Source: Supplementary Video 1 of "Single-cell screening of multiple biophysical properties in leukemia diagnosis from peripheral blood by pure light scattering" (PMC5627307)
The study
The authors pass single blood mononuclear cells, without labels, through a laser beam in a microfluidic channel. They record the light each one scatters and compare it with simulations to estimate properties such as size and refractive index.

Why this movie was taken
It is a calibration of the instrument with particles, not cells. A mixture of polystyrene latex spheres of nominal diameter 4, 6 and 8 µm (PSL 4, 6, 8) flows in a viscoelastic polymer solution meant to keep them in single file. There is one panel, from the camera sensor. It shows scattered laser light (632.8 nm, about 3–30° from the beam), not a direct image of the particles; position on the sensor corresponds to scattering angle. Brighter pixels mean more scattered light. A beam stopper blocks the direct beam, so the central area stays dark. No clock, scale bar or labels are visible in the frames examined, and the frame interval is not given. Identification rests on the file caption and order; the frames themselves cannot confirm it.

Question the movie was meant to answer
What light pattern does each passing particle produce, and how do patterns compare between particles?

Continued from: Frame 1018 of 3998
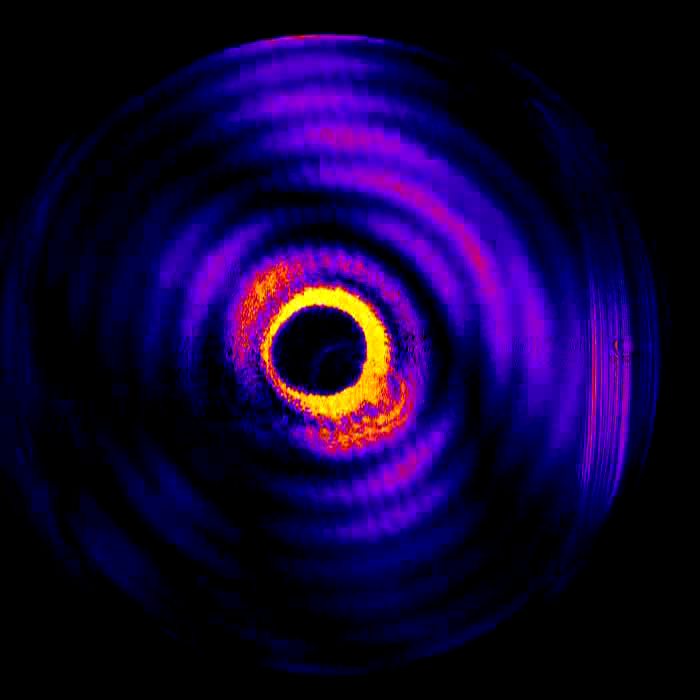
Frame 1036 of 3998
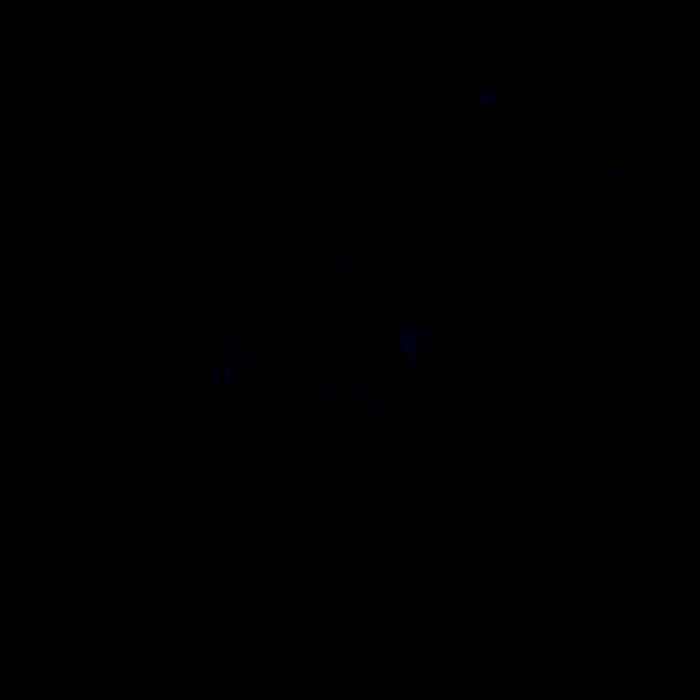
The lopsided object, probably a close or touching group of spheres, crosses stronger laser light and then leaves the beam. Its whole pattern brightens from 1018 to 1021, yet the broad lobes and the imbalance between opposite sides stay nearly unchanged. Because the brightness differs, these are not repeated frames, which strengthens the earlier impression that the object is not visibly tumbling.

The lobes should shift if the spheres rotated as a group or changed their spacing, so the object probably travelled as a stable unit. Low shear near the centreline could limit rotation, but the crossing may simply be too brief to show it. Fine fringes still cross the lobes at 1021, so the suggested extra scatterer remains possible.

By 1027 only a halo and a faint arc on the same strong side remain, perhaps partly image persistence. By 1036 the beam is probably empty, with even the usual stray light almost gone. This event should be excluded from single-sphere sizing.

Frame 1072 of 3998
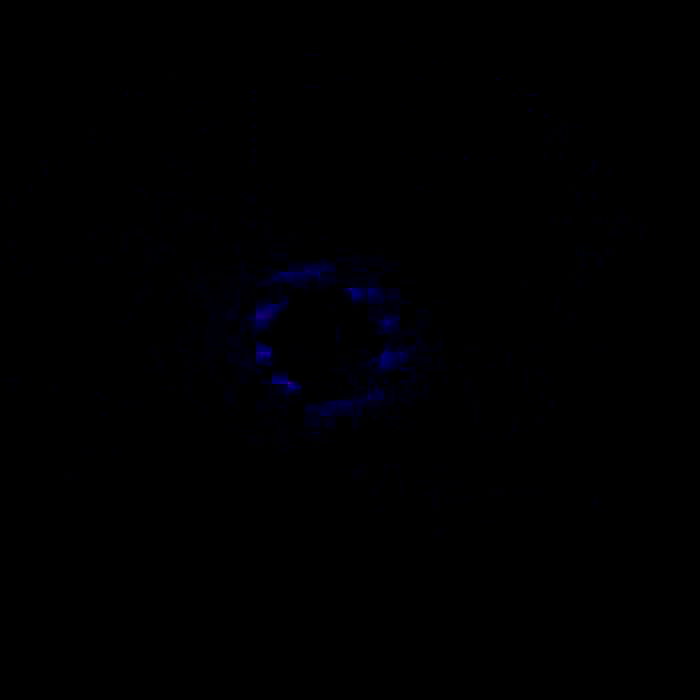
Another multiple-particle event crosses the laser, the seventeenth recognised, probably two similar spheres travelling close together, roughly one behind the other. Light first appears at 1048, is strong at 1060, weakens by 1066 and is nearly gone by 1072. The rings are cut into lobes by broad, nearly parallel dark bands. Two scatterers would produce such bands because their waves alternately reinforce and cancel according to the separation of their centres.

Opposite sides match better than in the lopsided event before it, which suits two nearly equal spheres lying across the beam. The bands run nearly at right angles to the direction in which single-sphere patterns drift, probably the flow direction, so the line joining the spheres lies roughly along the flow. The bands are closer together than the rings, so the centres are probably more than one diameter apart. The outer rings keep about the spacing of the probable 6 µm class. The spheres may be neighbours rather than touching, though overlap makes this uncertain.

The same gaps already break the faint ring at 1048 and stay in similar places through 1066, so the spheres show no clear rotation or separation. Single file therefore does not guarantee one sphere at a time in the beam, and such events need excluding from single-sphere sizing.

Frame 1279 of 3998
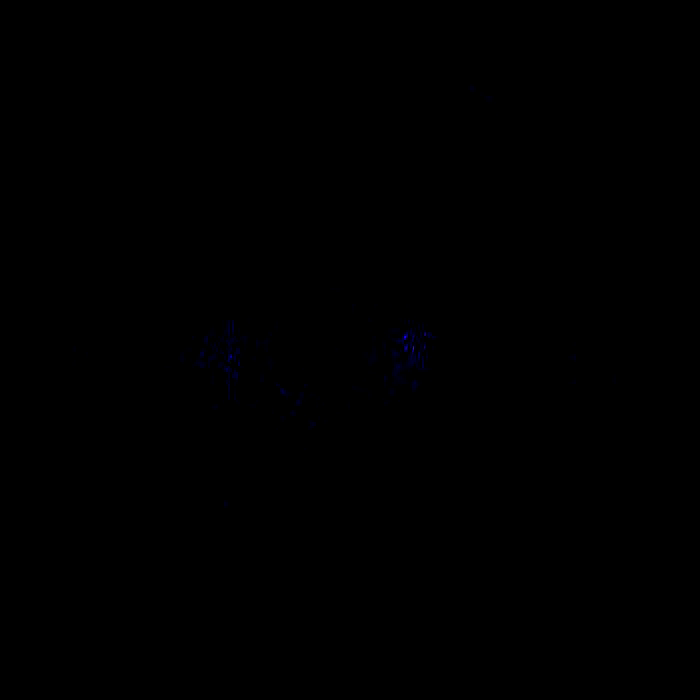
One weak scattering event has come and gone, and the beam is probably empty again. The paired spheres' broken halo has cleared by 1107. A faint ring at the stopper at 1135 becomes brighter at 1141 and is nearly gone by 1149, about the duration of an ordinary crossing. Only the usual grainy stray light remains at 1175 and 1279, and no other crossing appears between.

The object at 1141 does not scatter like a single polystyrene sphere. Its brightest light is a thin, one-sided arc at the stopper's edge. Outside this lie one broad, patchy ring and a few faint lobes, with no full ring series. Dim illumination at the beam's edge is not enough to explain this, because dim small spheres with similar light at the stopper, such as the one leaving at 330, still showed traces of outer rings. The narrow, lobed scatter is closer to the objects at 253 and 855, so an irregular or weakly refracting particle is likelier, perhaps debris. The lopsided arc could be laser light bent past the stopper.

Too few rings show to estimate diameter, and this event should not be counted as a bead.

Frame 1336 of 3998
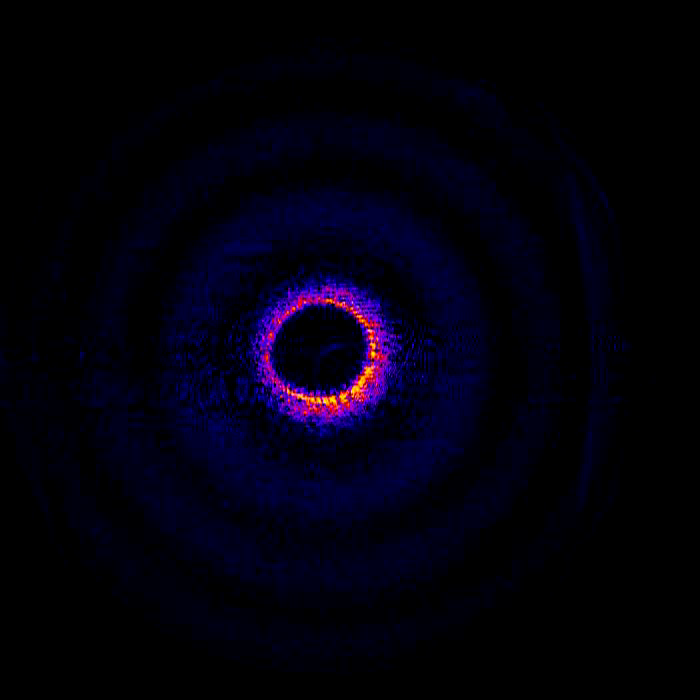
A single small sphere, probably nominal 4 µm like those at 31, 323, 484, 624 and 871, is now in the laser, making this the nineteenth recognised event. Its light forms about three broad, smooth outer rings across the collected angles. If the limit is near 30°, their spacing of roughly 7° suggests about 4 µm, and it is about twice the spacing of the probable 8 µm spheres, as the diameter ratio predicts.

The outer rings are faint. A smaller sphere generally scatters less light, but this one may also be away from the beam's brightest part. The light at the stopper's edge is grainy and stronger on one side, probably from interference with stray light or slight misalignment. The nearly unbroken outer rings argue against a close pair or clump, so a lopsided inner edge alone does not identify a cluster.

The beam was almost dark at 1289 and shows only a weak ring at 1331, so the sphere has just entered and no other crossing preceded it.

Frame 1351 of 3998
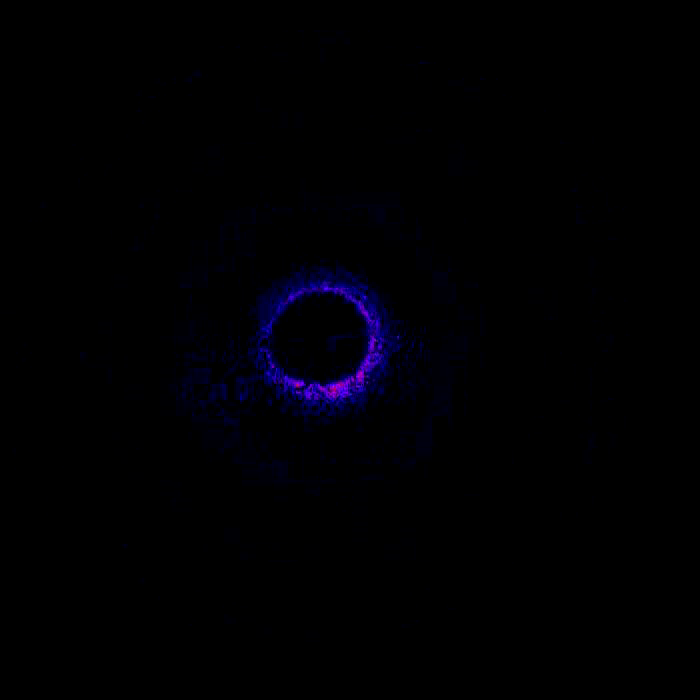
The small sphere, probably nominal 4 µm, crosses stronger laser light and then leaves. Its three broad outer rings brighten greatly from 1336 to 1343 at nearly the same radii, so their earlier faintness came largely from its position in the beam rather than its size alone. By 1349 they are gone, leaving strong light within 6 frames, much as the larger spheres did.

The rings are smooth at 1343, as one homogeneous sphere predicts, probably because its light now outweighs the stray light behind the earlier grain. The innermost ring is still thicker on one side, while its outer edge is nearly round, so an off-centre stopper shadow explains the imbalance better than a cluster. A small bright spot on the first outer ring is probably dust on the optics; a second sphere should add fringes more widely.

The grainy halo barely changes from 1349 to 1351. Image persistence or stray light therefore explains it at least as well as a departing sphere.

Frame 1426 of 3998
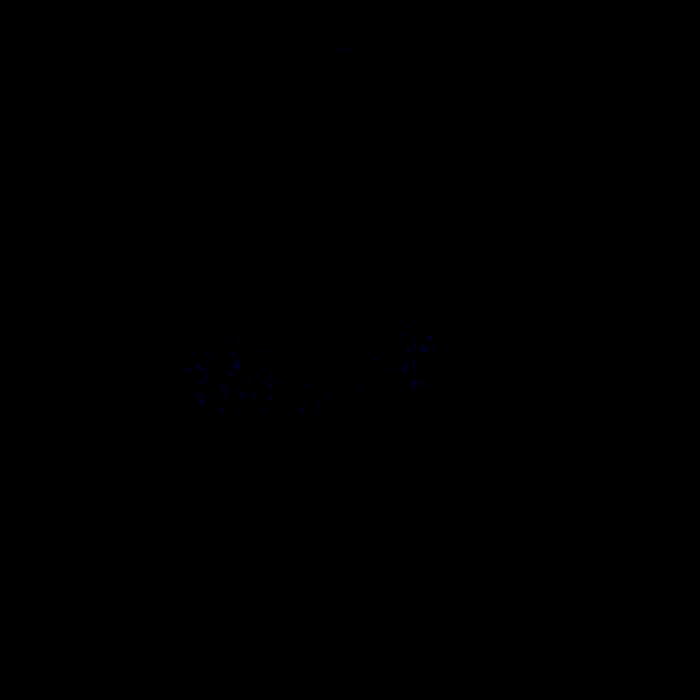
The small sphere has cleared the laser, and no later bead can be confirmed. The halo left at 1351 is gone by 1376. It was therefore not constant stray light, although a departing sphere, image persistence or fluctuating stray light would all fit.

The one notable change is at 1413, when weak, finely fringed light gathers in separate patches around the stopper, with a broken arc at its edge. The beam is almost dark at 1401 and 1426, so this rise lasted under 25 frames, about as long as a crossing. The usual stray light lies mainly to either side, whereas these patches also appear above and below. They are arranged somewhat like the narrow lobed patterns at 253 and 855, only much fainter, so an irregular or weakly refracting particle at the beam's weak edge is possible. Stray light may contribute too, because the outer streak is also present.

Without outer rings this should not count as another bead. No brighter phase appears before or after it: the beam is nearly dark at 1408 and holds only the usual patches at 1422.

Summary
Solid polystyrene spheres stand in for blood cells. Polymer flow should carry them in single file through a laser, and each scatters light according to its diameter and refractive index. My notes cover frames 1–1426 of 3998; the frame interval is unknown.

I recognised nineteen events. Thirteen looked like single spheres with smooth rings: six probably 4 µm (31, 323, 484–491, 624–631, 871, 1336–1343), five probably 6 µm (211–219, 364, 712–722, 953–961, 991–995) and two probably 8 µm (538, 802–803). Three had broken rings reaching wide angles, suggesting close pairs or clusters (697–702, 1009–1021, 1048–1066). Three gave lobed light only near the stopper, unlike polystyrene spheres (253, 855, 1141).

Crossings lasted about 15–25 frames and were irregularly spaced, sometimes only about 10 frames apart. Rings brightened and dimmed at nearly constant radii, as expected for an unchanged sphere crossing a beam of uneven intensity. Between events only weak stray light or faint halos remained (409, 727, 1036, 1426); some halos may be image persistence.

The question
The movie largely answers this. Single spheres produce concentric rings around the blocked beam, brightest near the stopper. They fall into three distinct groups: about three broad outer rings (31, 323, 871, 1343), about five (219, 364, 961) or six to seven (538, 803). Ring spacings in the three groups stand near 2.1 : 1.3 : 1, close to the inverse of 4 : 6 : 8. Calculated scattering for 4, 6 and 8 µm polystyrene in water gives about three, five and seven visible dark rings over this angular range, as seen. Spacing stays nearly constant as brightness changes (211–219, 1336–1343), so it is the better size guide.

Relative sizes are therefore well supported, but absolute sizes still depend on an angular scale that the frames do not give. Broken patterns at 697, 1021 and 1060 cannot be sized as single spheres.

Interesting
1. Three of nineteen events probably involved more than one sphere. At 1048–1066 two spheres seem to follow each other closely along the flow, so single file does not ensure one particle at a time, and cell doublets could similarly distort size estimates. The groups at 1018–1021 and 1048–1066 kept nearly the same lobes, with no clear tumbling, though crossings are brief. I am fairly confident of multiple scatterers, but not whether they touched. Simultaneous bright-field imaging and serial dilution would test this: chance pairs should become rarer, whereas stable clumps should persist.

2. The objects at 253, 855 and 1141 scattered almost only near the beam, in uneven lobes. The study's recording of blood mononuclear cells shows similarly narrow, irregular patterns. Leftover cells or soft debris may therefore be present in the bead sample. Confidence is moderate that these are not beads, low on what they are. Running clean carrier fluid, then filtered beads, would test it.

3. The whole ring pattern shifts the same way with the stopper's shadow in every single-sphere crossing compared at two moments (211–219, 538–545, 1336–1343). Pattern position therefore probably depends partly on particle position along the flow, which could bias cell measurements unless each pattern is re-centred. Confidence is fairly high. Stepping a fixed bead across the beam would test it.

